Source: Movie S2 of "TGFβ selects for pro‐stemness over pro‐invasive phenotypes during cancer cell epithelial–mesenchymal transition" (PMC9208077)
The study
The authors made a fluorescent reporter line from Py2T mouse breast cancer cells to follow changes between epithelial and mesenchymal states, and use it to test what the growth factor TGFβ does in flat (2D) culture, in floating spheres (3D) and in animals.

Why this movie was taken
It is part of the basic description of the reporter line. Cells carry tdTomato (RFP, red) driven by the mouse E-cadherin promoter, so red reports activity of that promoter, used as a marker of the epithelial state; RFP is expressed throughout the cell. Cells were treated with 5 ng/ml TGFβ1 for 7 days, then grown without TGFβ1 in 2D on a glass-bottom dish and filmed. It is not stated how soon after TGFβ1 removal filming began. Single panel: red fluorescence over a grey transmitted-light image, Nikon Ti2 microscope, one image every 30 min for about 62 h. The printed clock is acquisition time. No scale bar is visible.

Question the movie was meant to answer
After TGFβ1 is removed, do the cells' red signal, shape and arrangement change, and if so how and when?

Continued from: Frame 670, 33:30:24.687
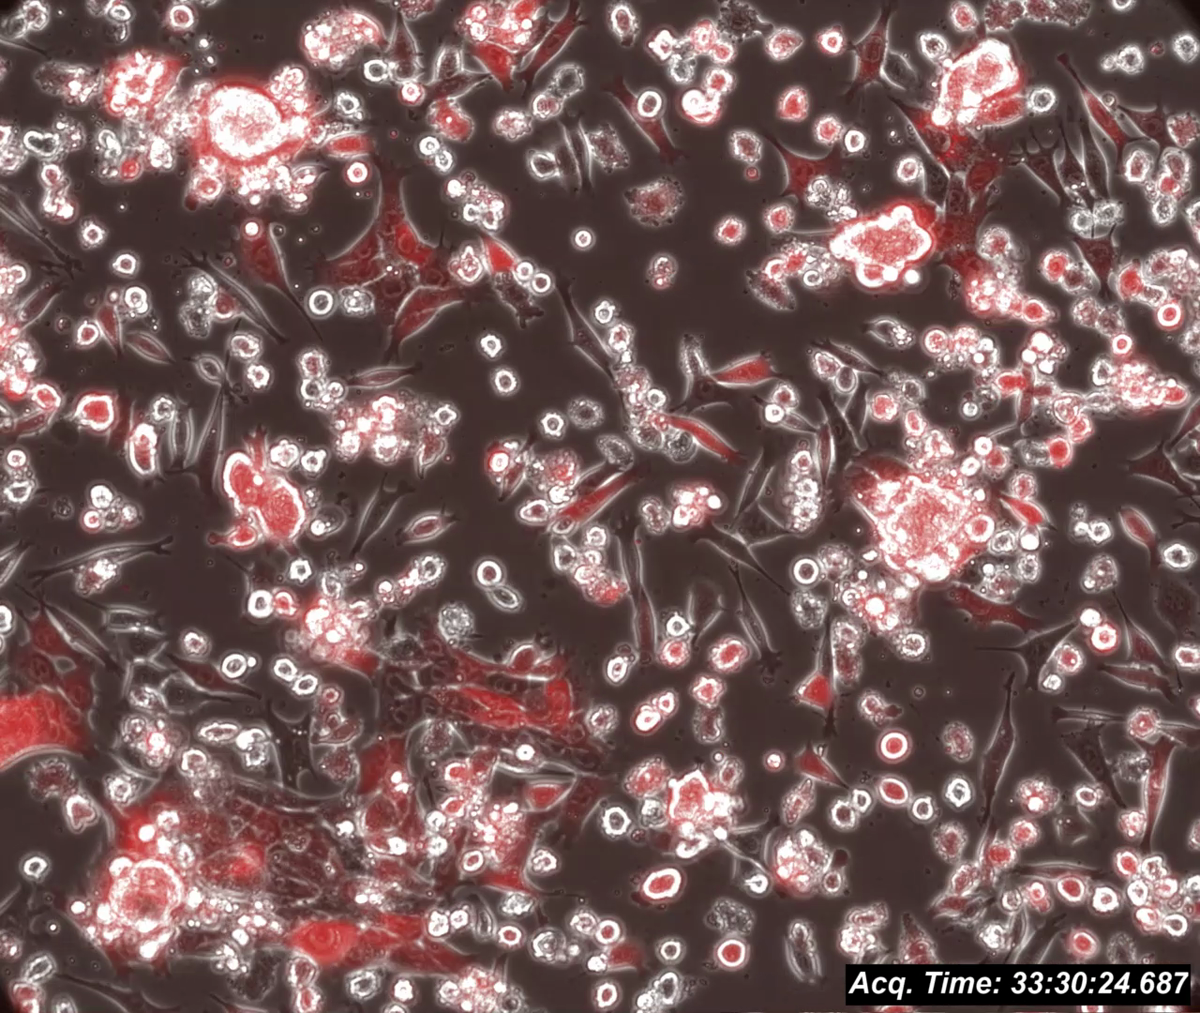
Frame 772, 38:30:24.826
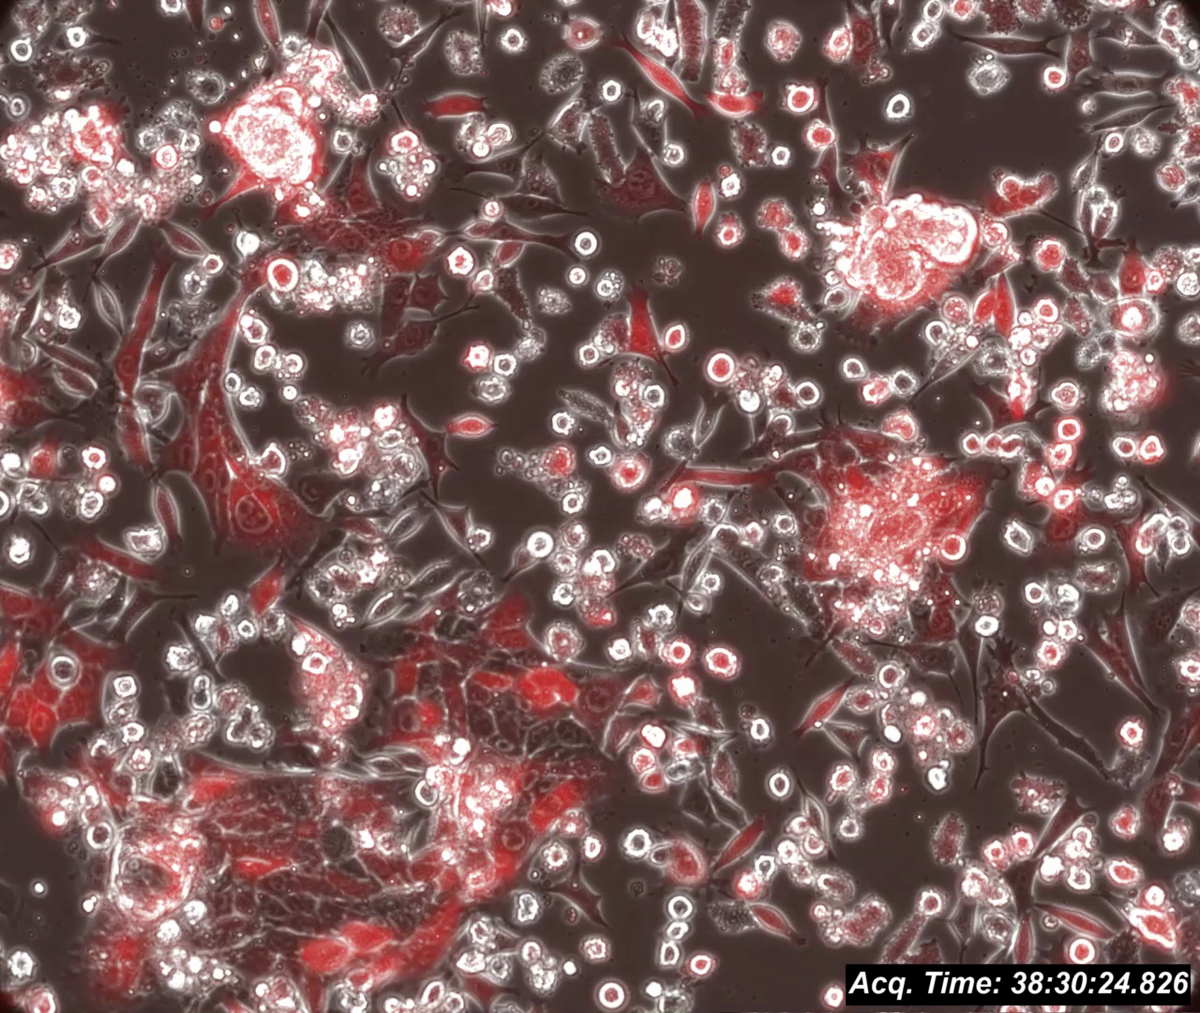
The tdTomato-rich cells are now building a broad epithelial-like sheet, and this time the gain lasts. At the lower left, the island and the flat group toward the centre run together by about 36:00. They still form one wide patch of closely packed, outlined cells at 38:30, while the rounded cluster on its outer side loosens into it. Reporter level varies from cell to cell within the sheet, so cohesion does not require equal promoter activity.

Other masses open too. A compact cluster on the left unrolls from 34:00 into a long, flat strap of joined cells, and the left-edge mass now shows polygonal cells. On the right, the large fused mass keeps a flat, bright margin from 36:00. Cell–substrate adhesion is probably outweighing contractility more widely, with E-cadherin a likely contributor to cohesion.

The two upper-right clusters instead pull together by 36:00 and remain compact, probably drawing in their flat bridge. Spindles and many round cells persist, so reversion is broader but incomplete.

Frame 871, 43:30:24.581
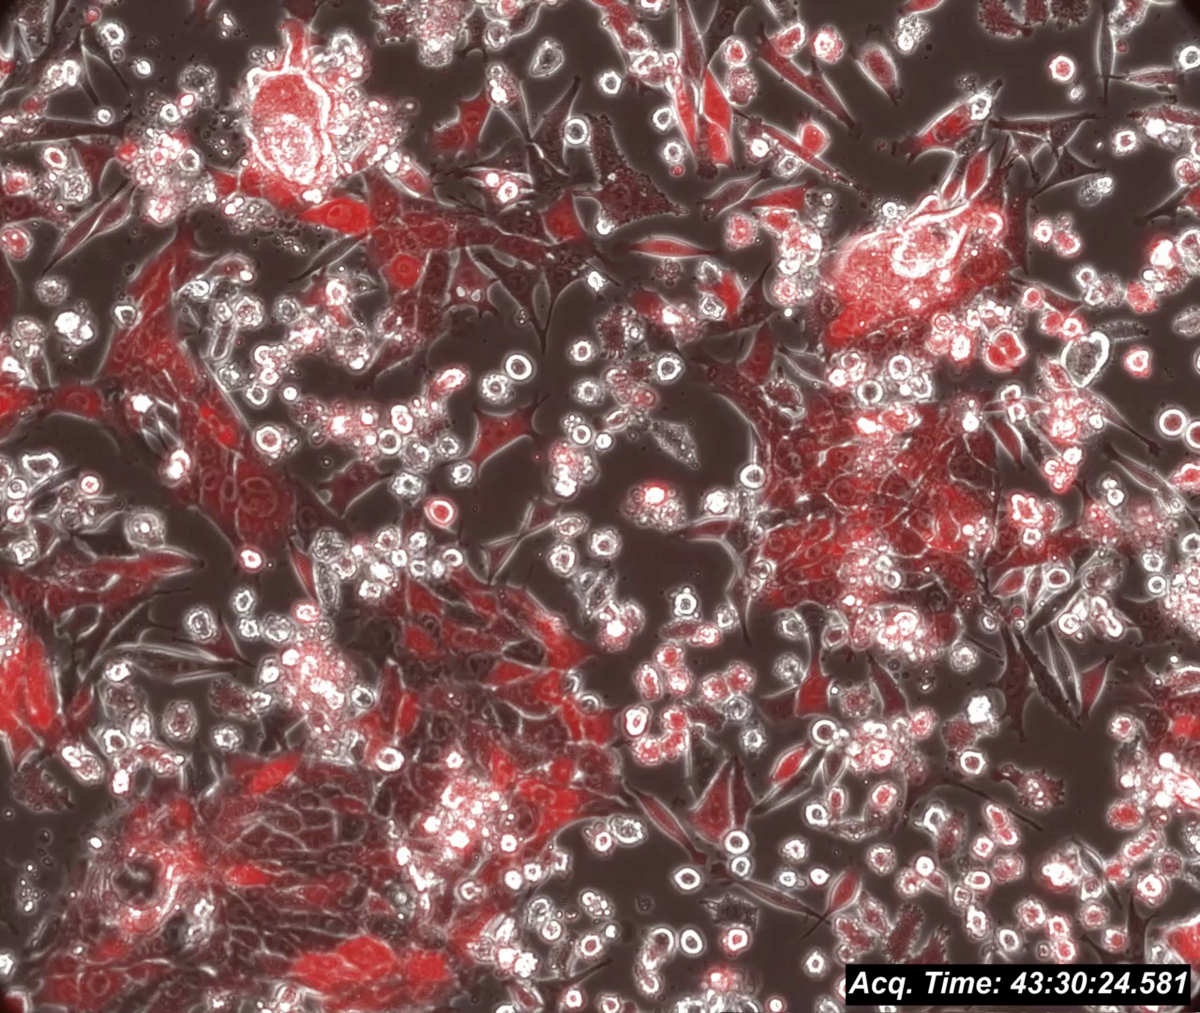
The tdTomato-rich cells are turning a second large cluster into an epithelial-like sheet, so the spread, cohesive state is no longer mainly at the lower left. The fused mass on the right, still mounded at 39:30, opens from 41:00 into a wide, thin patch of closely packed, outlined cells by 43:30, with rounded cells left on top. Its neighbour above, compact until 40:00, spreads a flat margin from 41:00 and is a broad wedge around a remaining mound by 43:30. Cells probably crawl out along the glass while their junctions hold, as substrate adhesion overcomes cluster tension.

The lower-left sheet has now lasted more than seven hours, and flat, labelled cells extend from the upper-left cluster as a joined strand. The left-edge mass instead draws in around 41:30, so spreading remains reversible there.

tdTomato stays clear in these thin cells and covers more area, but spreading of already labelled cells could explain that without a promoter rise. Spindles, some labelled, and round cells persist.

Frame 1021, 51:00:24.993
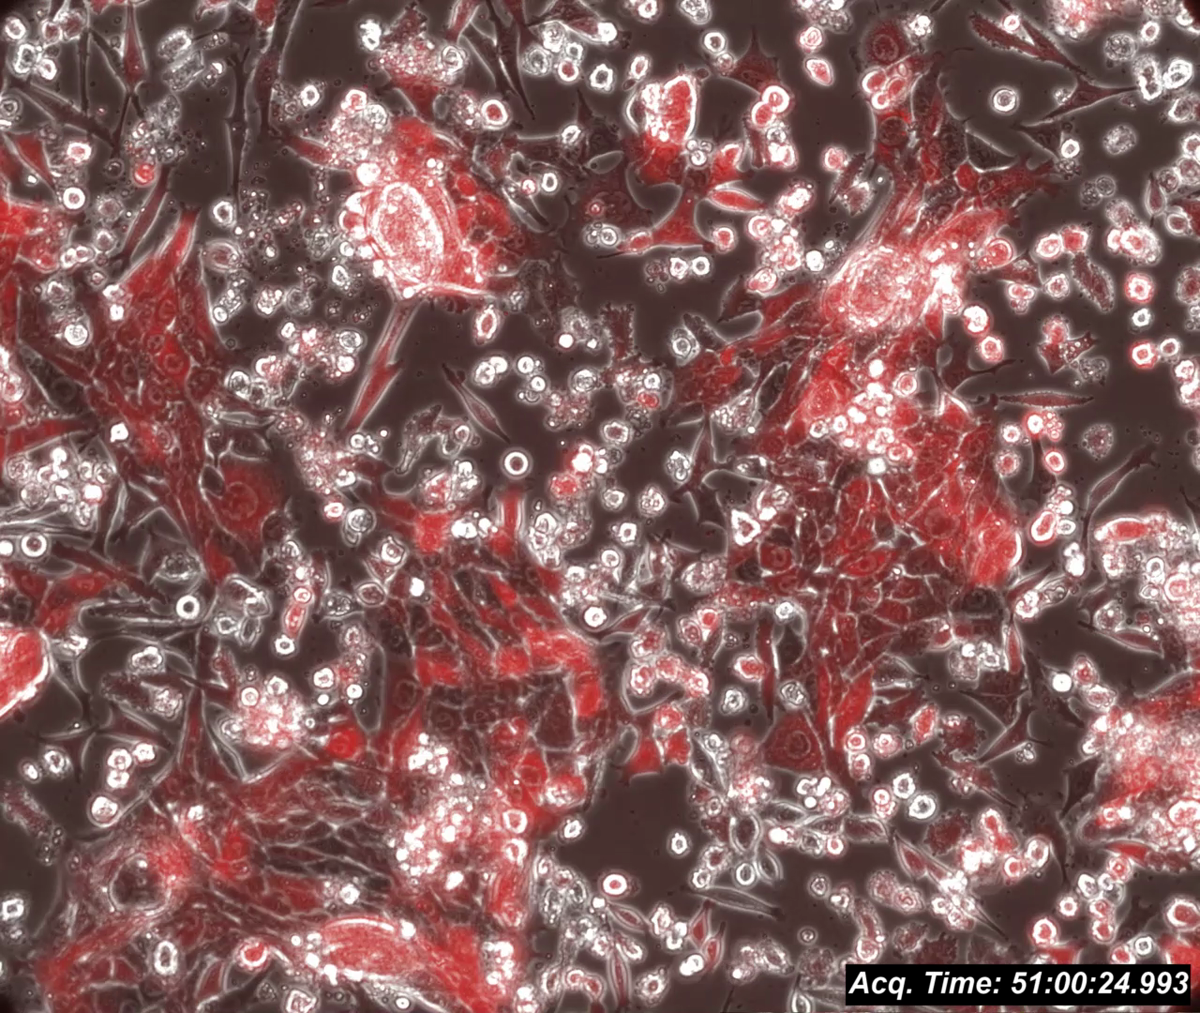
The tdTomato-rich cells are now linking separate epithelial-like patches. On the right, the upper wedge and the large sheet below it meet by about 48:30 and stay joined at 51:00 as one long band of closely packed, outlined cells. The strap on the left draws in its upper end around 47:00, respreads by 48:30, then broadens into a sheet of polygonal cells. Recovery after local contraction suggests that cell–cell and substrate adhesion now withstand tension better.

Tension still wins elsewhere. The upper-left cluster pulls in most of its flat strand by 48:30, leaving a tapered tail that thins into a spindle by 51:00. The left-edge mass rounds up, and part of the lower-left sheet's margin heaps into a ridge from 48:30, although the sheet itself persists.

tdTomato gains ground mainly by area in this interval. Flat labelled cells cover about a fifth more of the field, but their brightness is level, including in the right sheet and the strap's labelled cells, so organisation is advancing without a measurable reporter rise per cell. Spreading, growth and recruitment are the likelier causes. Spindles and round cells remain, so reversion is still incomplete.

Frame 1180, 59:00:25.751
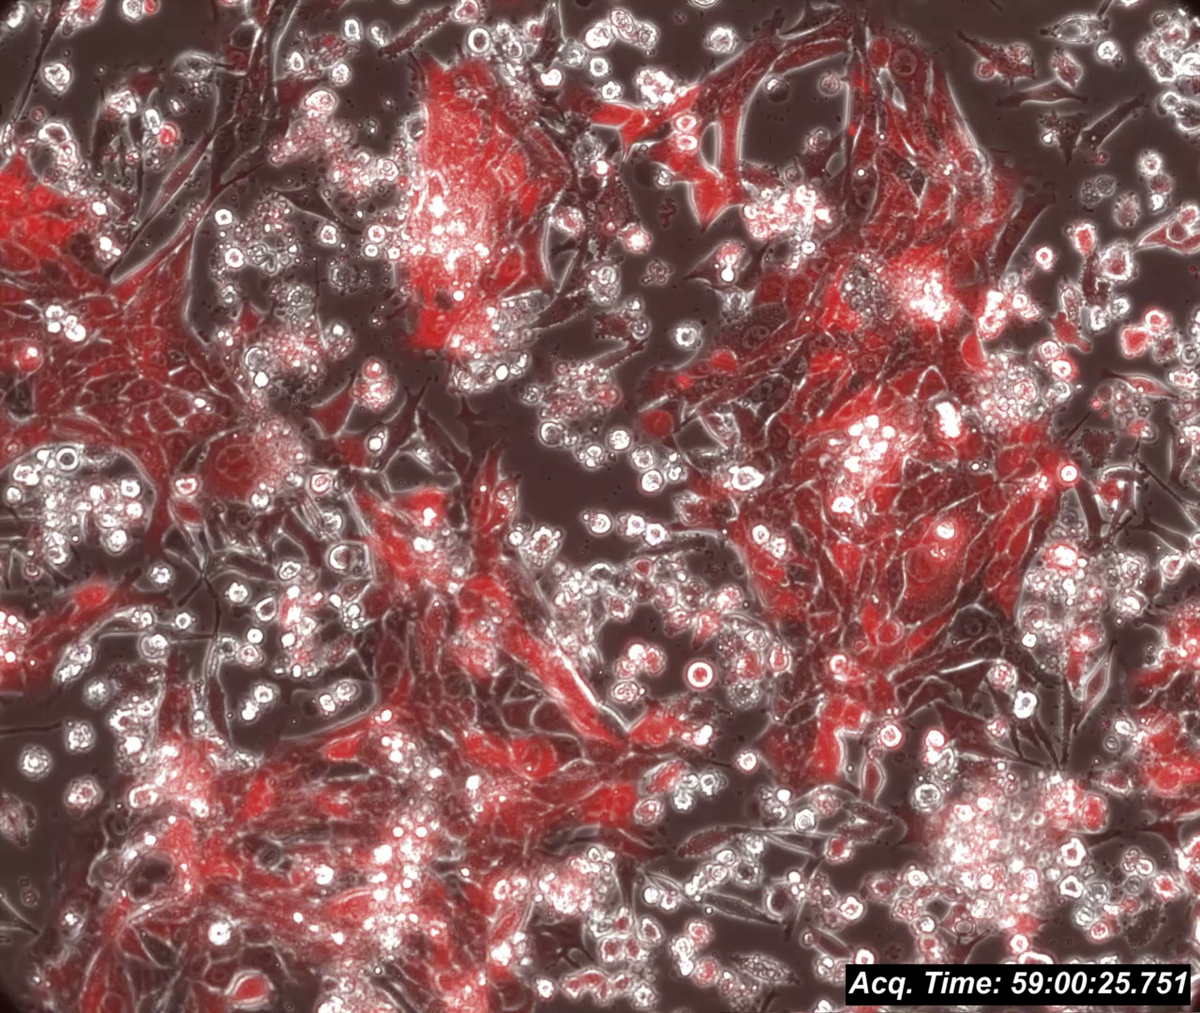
The tdTomato-rich cells are consolidating into large epithelial-like sheets, and even the most stubborn cluster now spreads. The upper-left mound stays compact past 53:30, elongates by 55:00, and by 59:00 is largely a flat, strongly labelled patch. Its tapered tail hangs on by a thread at 52:00, comes away as a single spindle by 52:30 and then shortens, so contacts under tension can still fail. The small group to its right flattens by 53:30 and reaches the right sheet's upper end by 59:00 through thin strands of cells.

On the left, the strap now forms a sheet reaching the field's edge. Its smooth, inward-bowed margin suggests tension shared across joined cells, probably by actomyosin. The lower-left ridge has flattened by 55:00, so that heaping was temporary.

Flat labelled cells become about a tenth brighter after 54:00, and those in the right sheet gain too, while the strap changes little. Because these sheets were already spread, this strengthens the case for promoter recovery, though unevenly; tighter packing could contribute. Round cells increasingly collect in grainy heaps, perhaps shed or dying. Weakly labelled spindles remain, so reversion is widespread but incomplete.

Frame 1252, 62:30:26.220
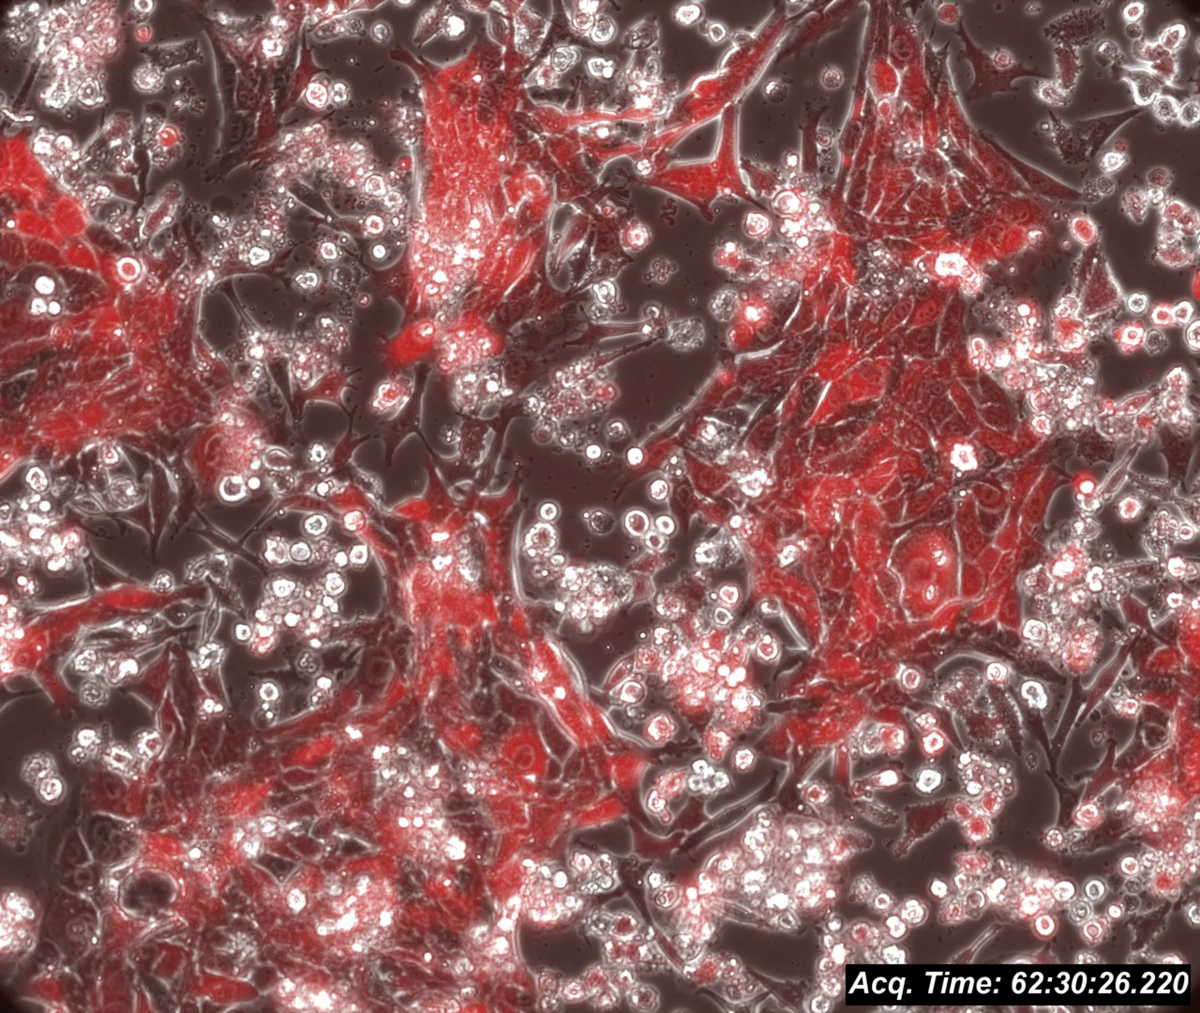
The tdTomato-rich cells end the film as joined epithelial-like sheets that mostly hold their ground and still gain signal. In the right sheet, cells keep closely fitted polygonal outlines while their tdTomato rises by about a fifth after 59:00, and flat labelled cells elsewhere brighten by about a tenth. Because the labelled area scarcely grows now, more reporter per cell, or thicker and tighter packing, explains this better than spreading. The sheet's lower tail draws in beside a smooth, curved margin by 62:30. The upper-left patch stays flat; its side edge straightens, and a strand of labelled cells ties it to the small group on its right by 62:00. Such margins suggest actomyosin tension carried across lasting cell–cell contacts.

Rounded cells heaped on the right sheet at 59:00 lie along its left side by 59:30, uncovering flat cells beneath, while the lower-right heap shifts sideways below the sheet. Moving as heaps, they are probably only loosely held, whether shed, dying or crawling.

Overall, the population gains cohesion mainly after 33 hours. Promoter recovery is plausible, but spreading of already labelled cells also increases reporter coverage. Weakly labelled spindles remain, so reversion is incomplete at 62:30.

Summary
Py2T cells balance cell–cell adhesion, grip on the glass and actomyosin contractility. In other work, TGFβ represses the E-cadherin promoter and favours separate, elongated cells. Here the withdrawn population starts sparse and mixed: round cells, weakly labelled spindles and many cells already carrying tdTomato. Until about 31 h, tdTomato-rich cells gather in clusters that join, split, flatten and round up again, as if contractility often beats attachment, while the flat labelled area falls and then stays low. Round single cells roughly double by then, and free glass shrinks, so growth is probably part of the story. A lower-left island repeatedly spreads and retracts, then merges with a neighbouring group by about 36 h into a lasting sheet of closely packed cells. The right-hand cluster opens from 41 h and joins the wedge above it by 48:30; the upper-left mound flattens by 59 h. By 62:30 large, linked, strongly labelled sheets occupy much of the field, with smooth margins suggesting shared tension. Recovered E-cadherin junctions probably help, but junctions were not imaged. Some spindles and many round cells remain.

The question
Partly answered. Arrangement and shape clearly change: scattered cells and clusters at the start and 18:30 give way to a flat island at 27:00, a broad sheet at 38:30 and linked polygonal sheets at 62:30. Lasting gains come mainly after 33 h. tdTomato follows a fall and then a rise. Flat labelled cells cover about 5% of the field at the start, about 3% at 18 h, 9% at 38 h and 23% at the end. Their brightness falls by about a fifth in the first 18 h, recovers modestly by 43 h, is level to 54 h, then rises; at the end it is some 40% above the low and slightly above the start. The late rise in already flat sheets favours promoter recovery. The early fall fits continuing repression with reporter loss and dilution, though clustering and bleaching may contribute. In the companion film of TGFβ onset, visible tdTomato falls by more than half within about 5 h as an island spreads, so signal can drop quickly, but bleaching and flattening may contribute there too. Many cells were labelled from the start, and after 30 days of TGFβ full reversion of Py2T cells took about 18 days (PMC3492491), so sheets within 62 h may arise largely from cells that never fully converted. Without single-cell tracking or controls, conversion cannot be separated from growth or spreading of already positive cells. The unknown removal time prevents dating the delay after withdrawal.

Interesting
1. Most followed sheets emerge from compact clusters after repeated spreading and retraction. Sheet formation may require adhesion to the glass to exceed cluster tension. Fairly sure of the pattern, unsure of the cause; test with mild myosin inhibition, integrin blockade or different matrix coatings.

2. Reporter and organisation are uncoupled: elongated single cells carry tdTomato, the 38:30 sheet mixes bright and dim cells, and sheets link between 43 and 51 h without labelled cells getting brighter. Cohesion may lead the reporter, cells may occupy hybrid states, or reporter persistence may blur timing. Sure of the mismatch, unsure of the meaning; test with a short-lived reporter, E-cadherin and vimentin staining, and single-cell tracking.

3. Round single cells about double in number by 35 h, then level off; they become mostly weakly labelled and collect in grainy heaps on and beside sheets. They may be dividing, dying, poorly attached or shed, or crawling in the amoeboid way described for sparse Py2T cells (PMC3492491), so selective survival or growth could contribute to the apparent reversion. Fairly sure that they accumulate, unsure of their fate; test with live caspase and membrane-integrity dyes, replating of floating cells, and never-treated and continuously TGFβ-treated controls.

